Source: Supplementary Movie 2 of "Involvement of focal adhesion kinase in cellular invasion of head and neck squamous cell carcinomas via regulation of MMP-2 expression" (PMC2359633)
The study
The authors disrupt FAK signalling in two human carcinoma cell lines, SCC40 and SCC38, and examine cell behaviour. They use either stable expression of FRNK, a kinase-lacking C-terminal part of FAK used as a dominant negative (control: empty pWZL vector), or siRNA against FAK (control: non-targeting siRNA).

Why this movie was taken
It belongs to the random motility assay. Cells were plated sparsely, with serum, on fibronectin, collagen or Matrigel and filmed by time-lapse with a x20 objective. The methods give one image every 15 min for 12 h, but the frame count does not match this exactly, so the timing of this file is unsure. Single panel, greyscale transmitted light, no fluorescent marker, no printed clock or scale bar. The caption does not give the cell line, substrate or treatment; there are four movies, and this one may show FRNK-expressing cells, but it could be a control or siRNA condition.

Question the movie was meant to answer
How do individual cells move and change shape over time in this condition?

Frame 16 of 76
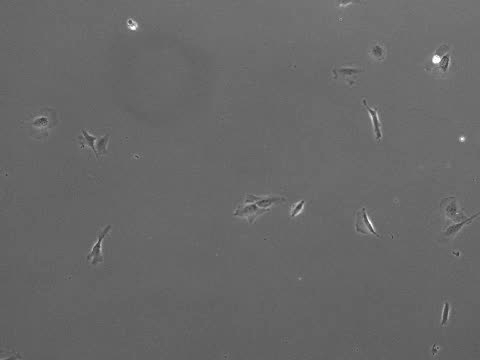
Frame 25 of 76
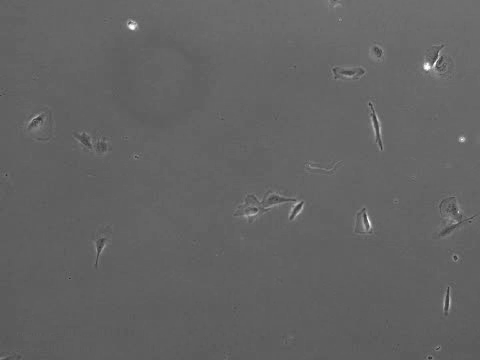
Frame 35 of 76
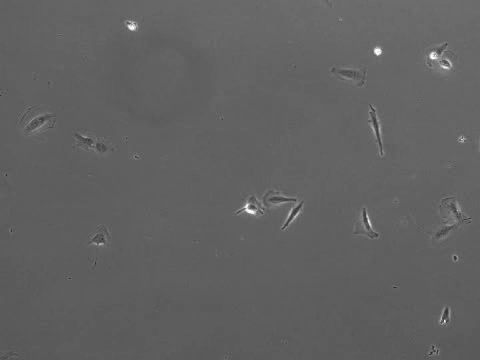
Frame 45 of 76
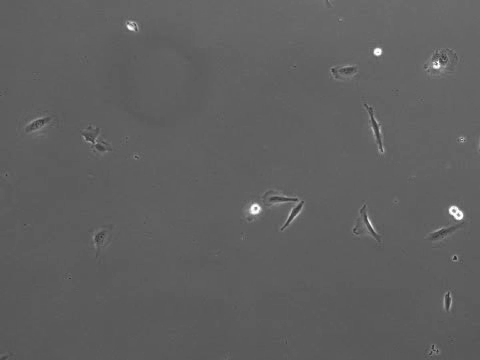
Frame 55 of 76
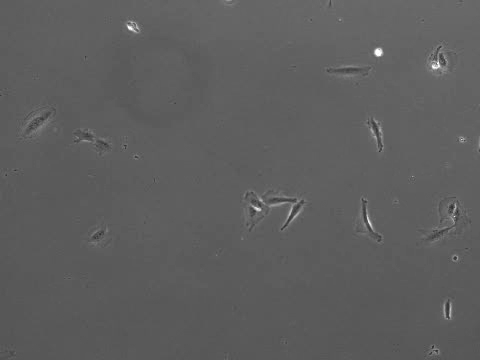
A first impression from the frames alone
The same end of the upper spindle lets go abruptly four times at nearly equal spacing. The frames show the upper end lost or sharply shortened at about 7 to 9, 28 to 31, 52 to 54 and 73 to 75, while the lower end holds or extends. The gaps are about 21 to 23 frames. Using the notes' count of 47 distinct images and the stated 15 min interval, that is roughly 3.5 h per cycle. The notes treat each loss as a separate event. A load-and-fail cycle, in which tension and adhesion size build until one end detaches, could behave as a slow relaxation oscillator (inference). The adhesion turnover rate, which FAK is known to influence, might set its period. Only four events are seen in one cell. Smaller changes at the upper process around frame 20, and the loss of the lower tip around frame 63, weaken strict regularity.

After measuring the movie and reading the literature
Cell end snaps back repeatedly; no proven clock
In one spindle-shaped cancer cell, one end suddenly pulled back four times at roughly even spacing, but a fifth, smaller pull-back, three at the other end, and uneven timing in four other cells leave no good evidence that a clock sets the rhythm.

What fails comes first. The claimed oscillator rests on three intervals in 1 cell, no movie is labelled by treatment, and adhesion and tension were not imaged. In four other cells with three or more releases at one end, 0 of 4 were evenly timed.

What is seen is real. With duplicates removed (47 distinct images), the upper tip of this spindle retracts 13, 13, 17 and 16 pixels along the cell axis at frames 8-9, 29-30, 53-54 and 73-75; duplicate frames differ by less than 1 pixel. The gaps are 13, 15 and 13 images, or 3.25 to 3.75 h if the stated 15 min applies.

The evenness depends on which events count. A fifth release at frames 17-19, about 9 pixels, is plain to the eye: a thin process is withdrawn and replaced by a neighbouring tip. With it the gaps become 6, 7, 15 and 13, and random timing matches that evenness about one time in ten. One stricter contour misses this event and finds a small one at 49-51 instead. From frame 57 the lower end also retracts, by 10, 17 and 13 pixels, and the cell becomes three-armed. Recovery takes several images after frame 30 but one after frame 54. A fixed-period load-and-fail device would be expected to regrow more consistently (inference).

Some measurements go the other way. The four largest losses alone are more even than uniform random timing usually gives (P = 0.007 to 0.035). Allowing a recovery time raises this to between about 0.02 and 0.15, before correcting for choosing the cell, end and events after viewing. A movie 3 cell gave three evenly spaced steps two images apart, on a doubtful contour. Drift control is imperfect: slow shifts of up to about 3.6 pixels over the movie and about 1 per step, on a non-static object.

Abrupt retraction itself occurs in all 3 other movies. The source paper describes multidirectional protrusion with FRNK and failure to release trailing edges with FAK siRNA, and Fig 5 plots mean speed only. Irregular, abrupt tail retraction is known in fibroblasts, one-ended oscillation is reviewed for cells on lanes, and FAK-depleted cells with two protruding ends are described. I judge this ordinary intermittent end retraction. Its cause, and any role for FAK, are untested.

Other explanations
1. Slow load-and-fail relaxation oscillator set by adhesion turnover: about 6%; mechanism untested. FOR: gaps 13, 15, 13 for the four largest losses. AGAINST: intervening upper and lower releases; recovery takes several images after frame 30 (tip y 113, 114, 109, 104) but one image after frame 54 (116 to 103); the tip sits nearly level (y 102-104) from frame 35 to 45, not a steady build-up. 
2. Random release with a recovery time, since a process must regrow before it can be lost: a form of the preferred account. It makes moderate evenness cheaper (P up to 0.15). 
3. Instrument or external cause (splice, jolt, focus): about 2%. AGAINST: even duplication; whole-frame change at the event steps is ordinary (1.2, 1.16, 1.08, 1.45). Limits: registration on a bright object, itself a cell and so not a static standard, shows slow shifts of up to about 3.6 px over the movie and about 1 px per step; my two debris-jitter measures failed. 
4. Contact with the horizontal cell, for the first loss only: the tip lies just beneath that cell in frames 5-8. Plausible, untested; it would make the first event a different kind from the other three. 
5. FAK or FRNK effect: cannot be judged, as 0 of 4 movies carry a treatment label.

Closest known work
Nearest: PMC11062138 (opened by passages), review of mesenchymal cells on 1D lanes: the back edge may oscillate while the front moves, or both ends oscillate; stick-slip and clutch models; periods 10-60 min in MDA-MB-231. Same: repeated extension and loss at one end, and the oscillator idea. Differs: confined lanes, shorter period, many cells. It cites Hennig 2020, Ron 2020, Sens 2020 and Amiri 2023, which I did not open. 
PMC10881163 (opened by passages): fibroblasts show 'irregular, abrupt retractions of a narrow trailing edge'; same event, called irregular. 
PMC7463699 (opened by passages): FAK-depleted fibroblasts elongate with two leading edges, or by failed tail retraction and reversed protrusion; same bipolar shape, no periodic release in the passages read. 
PMC9395190 (opened by passages): oscillating force dipoles at both sides in 3D matrix, periods about 8 min. 
PMC7380942 (abstract only; as described): rear RhoA/ROCK cycles of 5-10 min. 
Left as new: only the roughly 3.5 h spacing of the four largest losses in 1 cell, which is not established as a rhythm.

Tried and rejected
First contour trace clipped the top of the cell and lost the thin tip at frame 17; redone in a check and along the axis in a check. In a check the 'horiz' track jumped to the upper spindle, 'L1' and 'L2' shared one contour, 'vert' and 'hor' later merged with each other or neighbours, and the main cell's 23-px step at image 4 is a merge with the horizontal cell; these parts were discarded. The movie 1 'mid2' cell gave many releases (one end 3, 4, 15, 22, 23, 24) but its contour touched neighbours, so it was not scored. Debris jitter failed in checks. A check gave no output. The lower-right spindle of this movie lost both long processes at frames 8-13 and then showed one further upper-end step (image 19): no four-event series. Movie 4 cells gave too few clean events to score. A search for Amiri 2023 did not find it.

